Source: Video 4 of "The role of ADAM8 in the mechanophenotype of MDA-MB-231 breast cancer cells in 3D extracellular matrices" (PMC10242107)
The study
The authors compare human MDA-MB-231 breast cancer cells carrying a control shRNA with cells in which the membrane metalloproteinase ADAM8 is knocked down. They measure how the cells move into dense 3D collagen gels and how the surrounding fibers move, with or without inhibitors or added matrix proteins.

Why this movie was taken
It is an example of the raw live-cell recordings used for the fiber displacement analysis. Cells were seeded on a 3.0 g/l collagen I gel, incubated for 24 h and imaged in 3D on a confocal microscope at 37°C. Red is Vybrant DiD, which stains the cell membrane; grey is transmitted light, which shows the unlabelled collagen matrix. Single panel; scale bar 20 µm. The frame interval is not given and no clock is printed. Which cell line, drug or added matrix protein this file shows is not stated.

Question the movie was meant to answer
How do the cell and the matrix around it behave over time, and does any fiber movement depend on distance from the cell?

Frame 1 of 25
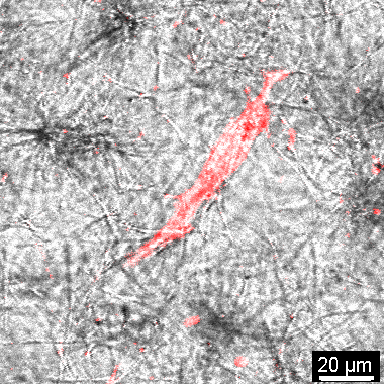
A single MDA-MB-231 breast cancer cell is stretched through a collagen I network in the elongated, mesenchymal form these cells commonly take in fibrous matrix. DiD in its membranes outlines a spindle roughly 90 µm long, with one end narrowing to a neck that flares at its tip, the other tapering, and short spikes along its flanks. In such cells, actin polymerization extends protrusions, integrins grip collagen, and actomyosin contraction pulls on those grips, moving the cell and dragging fibers. Membrane metalloproteinases, including ADAM8, can alter this by cleaving matrix or surface proteins; whether this cell has normal or reduced ADAM8 is not stated.

The cell already seems engaged with its surroundings after 24 h: a fiber runs on in line with the tapered end, others meet the flared tip, and several converge on one flank. That fits adhesion and traction, but a still frame cannot separate pulling from fibers that merely lay there and guided the cell. Nor does it show which end leads. The scattered DiD specks are probably shed membrane or dye aggregates, and the dark radiating hubs may be bundled collagen. The test is whether fibers near the cell move more than distant ones, as local pulling would predict.

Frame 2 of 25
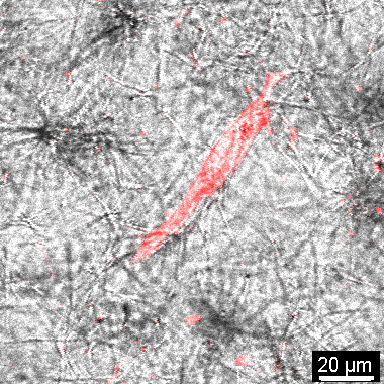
The cell is withdrawing its side protrusions and becoming a smoother spindle. Along the lower half, a sharp spike on one flank is gone, leaving only a low bump nearby, and the lobe on the opposite flank has pulled in, leaving a few DiD-stained flecks where its edge had been. The waist is slimmer while the segment nearer the tapered end is fuller, and both tips look slightly shorter, by about 1–2 µm. Actomyosin contraction with release of weak adhesions would probably produce this, although protrusions shifting out of the imaged plane could look similar. Neither end has clearly advanced.

Collagen strands lying along the vacated flank are now easier to see, probably because the membrane has uncovered them. The matrix, its attached specks and the distant hubs all shift together by under 1 µm, which suggests stage drift or bulk gel movement rather than local traction. No extra displacement of near-cell fibers is evident yet.

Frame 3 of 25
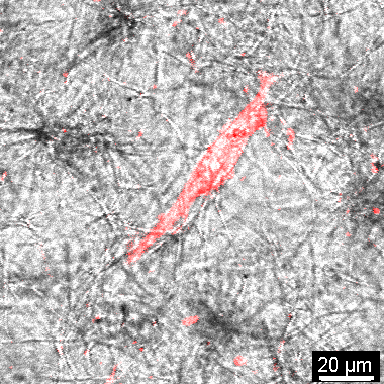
The cell is moving its bulk along its own axis toward the tapered end while both ends stay roughly in place. A dense DiD patch near the rear of the broad body has moved about 5 µm that way since frame 1, so contents are travelling inside a nearly fixed outline. The body also bulges on the flank where several collagen strands converge. Actomyosin contraction squeezing cytoplasm, and perhaps the nucleus, along the spindle could do this, although rolling or a change in the focal plane could also widen the profile.

The tapered segment has lost the fullness it had in frame 2. Its flank has pulled away from a parallel strand, leaving a clear gap, while faint ragged membrane appears on the opposite side. The flared tip has also spread sideways by about 2 µm beyond the background shift. These are probably local protrusion and retraction, and no leading end is established.

The matrix as a whole shifts by just under 1 µm. Beyond that shared shift, collagen ahead of the tapered end is drawn about 0.2 µm toward the cell, and collagen beside the far end moves about 0.1 µm inward, while distant matrix does not. This first sign of local pulling at both ends fits a cell contracting between its grips.

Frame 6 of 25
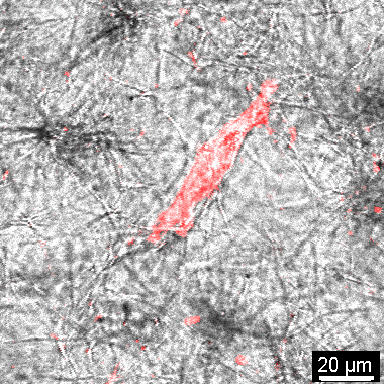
The cell shortens from both ends while its contents keep moving toward the tapered end. That end retracts about 9–10 µm along the axis, nearly all of it between frames 3 and 4, then almost stalls. A step followed by a pause fits stored actomyosin tension breaking that end's weaker integrin grips, though the thin tip may partly have left the imaged plane. DiD-stained flecks appear ahead of it, about 4–5 µm to the side of the vacated path and across a collagen strand from it. They may be torn-off membrane or parts of a thin process seen only in pieces. The end now splits into two short lobes beside a crossing collagen strand, which may be holding it.

The opposite tip loses its flare and pulls back about 3 µm. A shoulder swells on the flank away from the converging strands, probably as cytoplasm fills the shortened body. The dense DiD patch in the body moves another 3 µm toward the tapered end, so the bulk shift continues although that end retracts.

Collagen ahead of the tapered end does not spring outward as the tip lets go. It is drawn a further 0.2–0.3 µm toward the cell while distant matrix stays put, so remaining grips probably keep pulling.

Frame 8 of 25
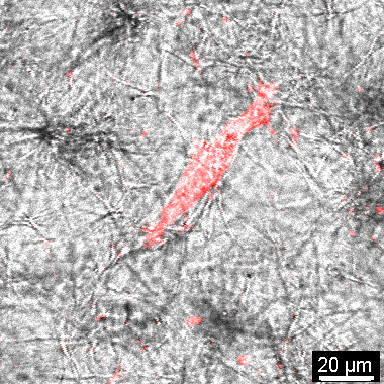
The cell resolves its split, tapered end into a single tip by keeping one lobe and withdrawing the other. The lobe on the side of the converging strands thins to a ragged edge in frame 7 and is gone by frame 8, leaving DiD-stained flecks near the crossing strand. The surviving lobe narrows into a finger and extends about 2 µm onto the path vacated earlier. Protrusions commonly compete this way in fibrous matrix: one with firmer integrin grip and continued actin polymerization persists while actomyosin pulls in its rival. That mechanism is inferred here.

The opposite tip changes from a rounded knob to a splayed end with short spikes, and the flank shoulder pushes out a faint fringe, so protrusive activity resumes at several sites without a clear leading end.

The withdrawn lobe exposes more of the converging strands. Collagen ahead of the tapered end moves another 0.2–0.3 µm toward the cell beyond the shared shift, for a total of about 0.6 µm since frame 1, while distant matrix does not. The cell is therefore still hauling on that side even as it exchanges lobes.

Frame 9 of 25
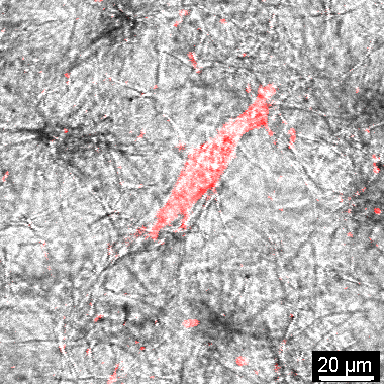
The cell reverses the previous step: its surviving finger pulls back about 3 µm relative to the matrix, so that extension was a brief probe. Faint, ragged DiD-stained membrane now trails from this end toward the older flecks, on a line several µm to the side of the path vacated earlier. It is probably retraction fibers or a thin second protrusion partly out of plane. Weak integrin grip giving way under actomyosin tension would explain the finger's quick reversal.

On the flank with the converging strands, a narrow spur now joins the body to the site where the rival lobe seemed to have gone, next to the crossing strand. Frame 8 therefore did not settle the competition; the lobe either regrew or had stayed connected outside the imaged plane.

The opposite tip draws in its spikes and becomes a knob again, and the shoulder loses its fringe, with a separate fleck nearby. Beyond the shared shift of about 0.8 µm, collagen ahead of the tapered end neither advances nor recoils. It stays drawn in by about 0.6 µm, so losing the finger did not release the tension held there.

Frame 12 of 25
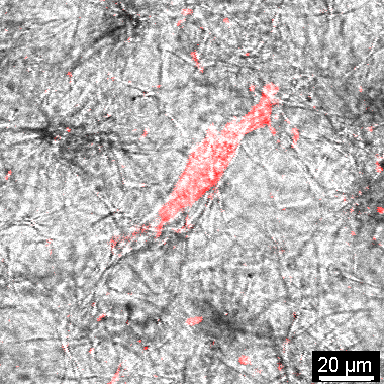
The cell repeats its slow-out, fast-back cycle at the tapered end, and ends this cycle with a narrower base. Over frames 10 and 11 this end spreads a foot about 2 µm outward, while the neighbouring spur briefly thickens where it meets the crossing strand. By frame 12 the foot has snapped back about 4 µm, leaving only a thin stalk below the narrowed body. Gradual actin-driven extension followed by abrupt failure of integrin grips under actomyosin tension would explain this asymmetry.

The spur loses its visible link to the body, but DiD-stained flecks remain on the crossing strand. A more continuous speckled trail now runs several µm beside the vacated path, on the other side of a collagen strand. Because it becomes more complete away from where the end withdrew, it is more likely a thin new process than membrane left behind, although it could also be coming into focus.

A small, faint lobe rises on the opposite flank. The knobbed far tip moves only with the matrix, so it appears anchored rather than advancing. Collagen near the tapered end stays drawn toward the cell, moving at most about 0.1 µm more, and shows no clear recoil where the foot let go.

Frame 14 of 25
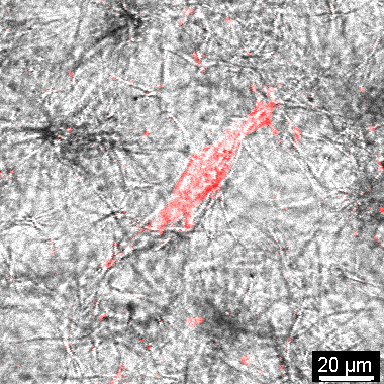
The cell is shifting membrane and body volume toward its tapered end while the opposite side withdraws, its most polarized change so far. By frame 13 the narrow stalk has widened and the neighbouring spur has rejoined the body. By frame 14 they form a broad forked foot against the crossing collagen strand, which now probably serves as a shared foothold. The far knob persists through frame 13, then collapses about 4 µm and leaves faint prongs, while the nearby flank lobe shrinks to a fleck and that shoulder pulls in. Actin-driven spreading at one end with actomyosin contraction and adhesion release at the other could explain this, though a tilt out of plane would contribute.

The outermost DiD flecks also reach about 6 µm farther along the collagen. Membrane merely left behind would not advance, so at least part of the trail is probably a thin, live protrusion.

Collagen ahead of this end is now drawn in by about 0.8 µm since frame 1, and by about 1 µm at one fiber junction beside the trail, with roughly 0.1 µm of that possibly added in this interval. Distant fibers show only the shared drift. The foot therefore spreads into matrix already under pull.

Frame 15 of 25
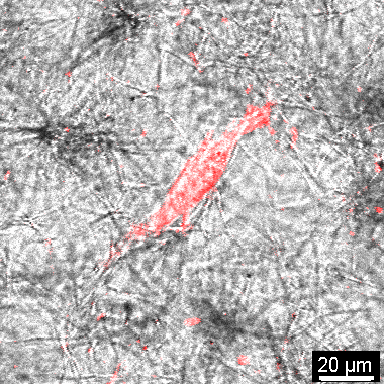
The cell is feeding membrane into its tapered-end protrusion, consolidating it without extending it. The gap in DiD signal between the foot and the outer flecks has largely filled, leaving an almost continuous, ragged arm about 20 µm long, thickest near the body. Its outermost point keeps its place in the matrix, so the cell is probably reinforcing an existing process by actin-driven spreading and cytoplasmic inflow, though a thin process rising into the imaged plane would look similar. This strengthens the reading of that trail as live protrusion.

The forked foot becomes unequal: the prong beside the converging strands thins to a spur, still touching the crossing strand, as a clear space opens beside it. The cell may be favouring the arm while keeping a secondary grip. The far tip loses most of its faint prongs and swells sideways, and a small spike rises on the nearby flank, so that end stays active.

Beyond the shared drift of about 1.1 µm, the matrix near the arm does not move further. It stays drawn toward the cell by about 0.8 µm, so the cell holds its pull while it fills the arm.

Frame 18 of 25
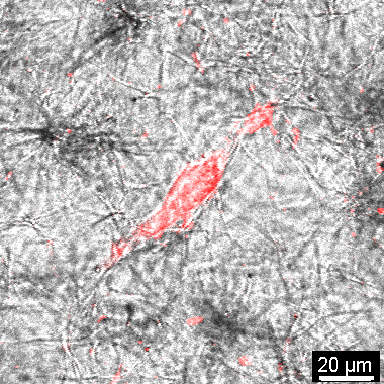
The cell is drawing its bulk out of the far half and packing it toward the tapered end, continuing the polarization seen at frame 14. The shoulder spike first lengthens into a finger at frame 16, then is gone by frame 17. Next the upper body retreats several µm along the axis, so by frame 18 only faint DiD-stained wisps join it to the far knob across about 10 µm. That knob keeps its place to within a few tenths of a micrometre, as expected if integrins still anchor it while actomyosin squeezes cytoplasm out of the neck, though the neck could also lie out of plane.

At the tapered end the spur broadens and merges into the body beside the crossing strand. The arm's outer tip fades at frame 17, then returns about where it was, slightly farther out, with denser membrane behind. This end now looks like the probable front.

The matrix now moves unevenly. Collagen beside the arm is drawn in by nearly 0.9 µm at frame 17, then slackens by about 0.2 µm at frame 18. Strands along the converging flank shift about 0.3 µm in the direction the body moves, although they also partly fade with focus, so that shift is less certain.

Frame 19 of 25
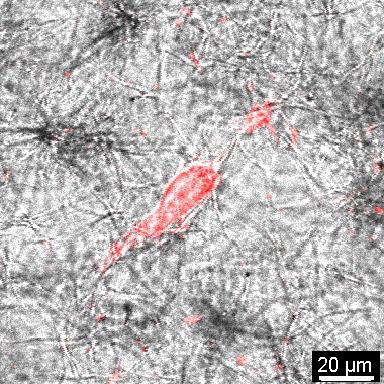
The cell is now lengthening at its tapered end while its bulk pulls away from the far knob, the best evidence so far that the tapered end leads. The arm's tip advances about 2 µm past the shared drift, and DiD-stained membrane fills the gap between the body and its outer part. Meanwhile the body's rear edge retreats about 3 µm and rounds into a blunt end. Actin-driven extension at the front and actomyosin contraction at the rear would explain this. Earlier tip advances of this size reversed, but the body's travel toward this end has continued since the first frames.

The wisps linking body to knob have mostly vanished, exposing the collagen strand between them. The knob keeps its place in the matrix; it is either held by a tether too thin or out of plane to see, or is being left behind. The flank spur thins to a ragged hook beside the crossing strand.

Beyond the shared background drift of about 0.8 µm, neither end's collagen moves by more than about 0.1 µm in this interval. Collagen ahead of the arm stays drawn in by about 0.7 µm, so the front keeps tension on it as the rear thins.

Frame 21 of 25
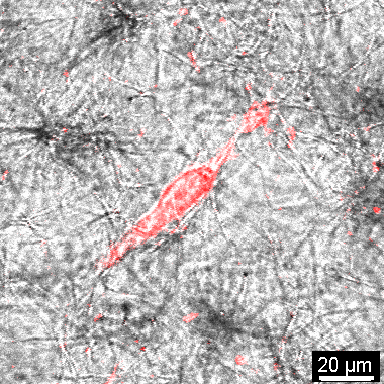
The cell restores its membrane bridge to the far knob, so it stays one long spindle instead of leaving that end behind. A thin DiD-stained process appears along the exposed collagen strand by frame 20, and by frame 21 it widens into a neck nearly reaching the knob. Its quick return on the same path suggests that a tether had persisted, too thin or out of plane to see, and that cytoplasm refilled it or it came back into focus. The rear therefore did not detach, although the broad body stays in its forward position.

The body slims as the neck widens, which fits volume spreading along the axis. The opposite arm becomes denser, but its tip holds or slips back about 1 µm relative to the matrix, so it is again consolidating, not advancing. The flank spur thins to flecks beside the crossing strand, leaving a gap.

Collagen beside the knob begins to move toward the body, by about 0.1 µm at frame 21, at the edge of what can be resolved. Collagen ahead of the arm relaxes by a similar amount but is still drawn in by about 0.6 µm.

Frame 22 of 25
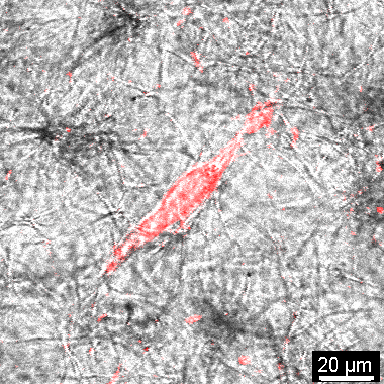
The cell is refilling its far half and is again one nearly continuous spindle. The neck that reappeared in the last interval has broadened, and DiD-stained membrane now reaches the knob, with only a narrow pinch where they meet. The body's blunt shoulder blends into this neck, as expected if cytoplasm flows back along a tether, although a small focus change would also brighten it. The broad body itself slips back only about 1 µm, so the cell keeps most of the ground its bulk gained.

At the tapered end, the ragged, splayed arm gathers into a narrower point lined up with a collagen strand. Its tip gains at most 1–2 µm, within the range of earlier reversible probes, so the arm is probably reorganizing along the fiber. The flank spur again shows a thin stalk to its flecks beside the crossing strand, suggesting that this contact repeatedly thins without being lost.

Beyond the shared drift of roughly 1.3 µm, collagen beside the knob shifts about 0.1 µm toward the body, and one strand touching it by about 0.2 µm. Distant hubs do not follow, so the far end is probably pulling on its fibers again.

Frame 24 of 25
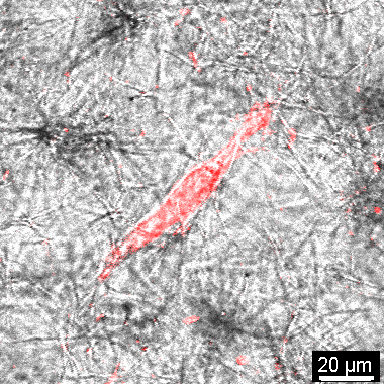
The cell is extending its tapered end along the collagen strand while keeping the far end connected. The point that formed at frame 22 gains about 2–3 µm by frame 23, then holds at frame 24. DiD-stained membrane in the arm first thins, then fills in behind, as if the tip pushes out before membrane and cytoplasm catch up. Actin-driven protrusion guided by the fiber would explain this, but the gain is no larger than the earlier advances that reversed.

At the other end the neck thickens and the pinch beside the knob largely disappears, further supporting a retained connection. A faint side process also grows several µm from this neck, so new protrusion is not confined to the tapered end. The cell is elongating at the front while volume returns toward the rear.

The flank spur draws into a shorter, denser tuft. The matrix shares a drift of about 1 µm, but a strand touching the knob moves about 0.4 µm farther toward the body, and the knob itself by about 0.2–0.3 µm. Fibers farther out beside that end move less than 0.2 µm, as expected for local traction as the neck refills.

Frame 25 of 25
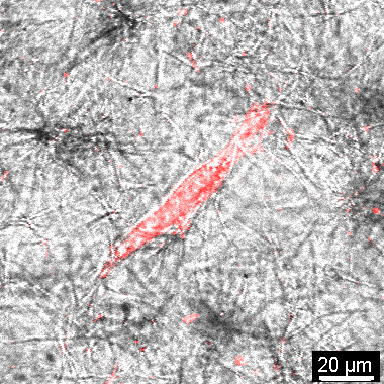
The cell widens its far half while its tapered end slips back, so the latest elongation ends as another small reversible probe. The faint side process seen at frame 24 is now a broader DiD-stained web between neck and knob, and the neck beneath it is fuller. Membrane and cytoplasm probably spread sideways along an actin-supported protrusion there, though a slight focus change could exaggerate it. At the other end, the arm's tip retreats about 1.5 µm relative to the matrix and its base narrows, as expected if weak integrin grips yield to actomyosin tension. The flank tuft persists.

The spindle is again about 90 µm long, as at the start, but both ends now lie about 11 µm farther toward the tapered end and the body has moved with them. Repeated extension, release and volume transfer have thus added up to a modest net advance. Collagen remains drawn inward at both ends, by about 0.6 µm ahead of the arm and 0.3 µm beside the knob, while distant matrix shows only the shared drift. Fiber movement therefore falls off with distance from the cell. This movie alone says nothing about ADAM8's contribution.

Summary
This MDA-MB-231 cell works as a stretched spindle pulling on collagen from both ends. Actin probably pushes out its protrusions, integrins hold fibers, and actomyosin contraction moves its volume and withdraws weakly held ends. Its bulk travels toward the tapered end from the start: a dense DiD patch at the rear of the body moves more than 20 µm by frame 20, while the ends act in fits. The tapered end retracted 9–10 µm, mostly between frames 3 and 4, then probed with quick reversals at frames 9 and 12. From frame 14 it built a long arm on a neighbouring track, while the far tip collapsed to a nearer position and kept a knob. The neck thinned almost to nothing at frames 18–19, then refilled from frame 20 as the body slipped back a few µm.

Between frames 1 and 25 both ends moved about 11 µm and the body about 13 µm toward the tapered end, at nearly constant length. The cell made a halting net advance.

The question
Yes: fiber movement depends on distance from the cell, though it is small. The whole field jitters by up to about 2 µm, in no steady direction. With that shared motion removed, collagen ahead of the tapered end is drawn toward the cell by about 0.45 µm at frame 6 and 0.6–0.9 µm by frames 8–17, and stays mostly drawn in. It does not spring back during the large retraction. Collagen beside the far knob moves about 0.3 µm toward the body by frame 25, mainly as the neck refills. By frame 13 the median displacement is about 0.2 µm within 8 µm of the cell and 0.07 µm beyond 40 µm; the most displaced tenth of positions moves at least 0.8 µm near and 0.13 µm far.

The pull is uneven: strongest ahead of the tapered end, slight along the flank away from the converging strands. Cells pulling collagen inward by actomyosin contraction is known from fibrosarcoma cells (PMC9110550). Myosin is not shown here, one optical plane hides vertical motion, and pulling before the movie is unknown. Nothing here isolates ADAM8.

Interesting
First, the body advances while the tapered end retracts and probes, and appears as a distinct oval by frame 21. It may contain the nucleus; tumor cells in random collagen need actomyosin contractility to move it (PMC9110550). The travel is fairly certain, the nuclear identity a guess. A nuclear stain, with myosin inhibition, would test this.

Second, the far knob keeps its place to within a few tenths of a micrometre while its neck nearly vanishes and then refills (frames 18–25), and nearby collagen is drawn inward as it refills. A thin tether may preserve an adhesion and let the cell hold or retension its rear. I am moderately sure the link persisted, but focus could contribute. Finer z-stacks, labeled adhesions and laser cutting of the neck would test it.

Third, the tapered end does not simply return along its vacated path. The new arm grows about 5 µm to the side, across a collagen strand, from flecks first seen at frames 5–7, and later settles along that strand. The cell may be choosing a better-anchored or more open track. The sideways switch is clear; its cause is not. Labeling integrins and collagen, imaging cleaved collagen, and inhibiting proteases would separate these possibilities.

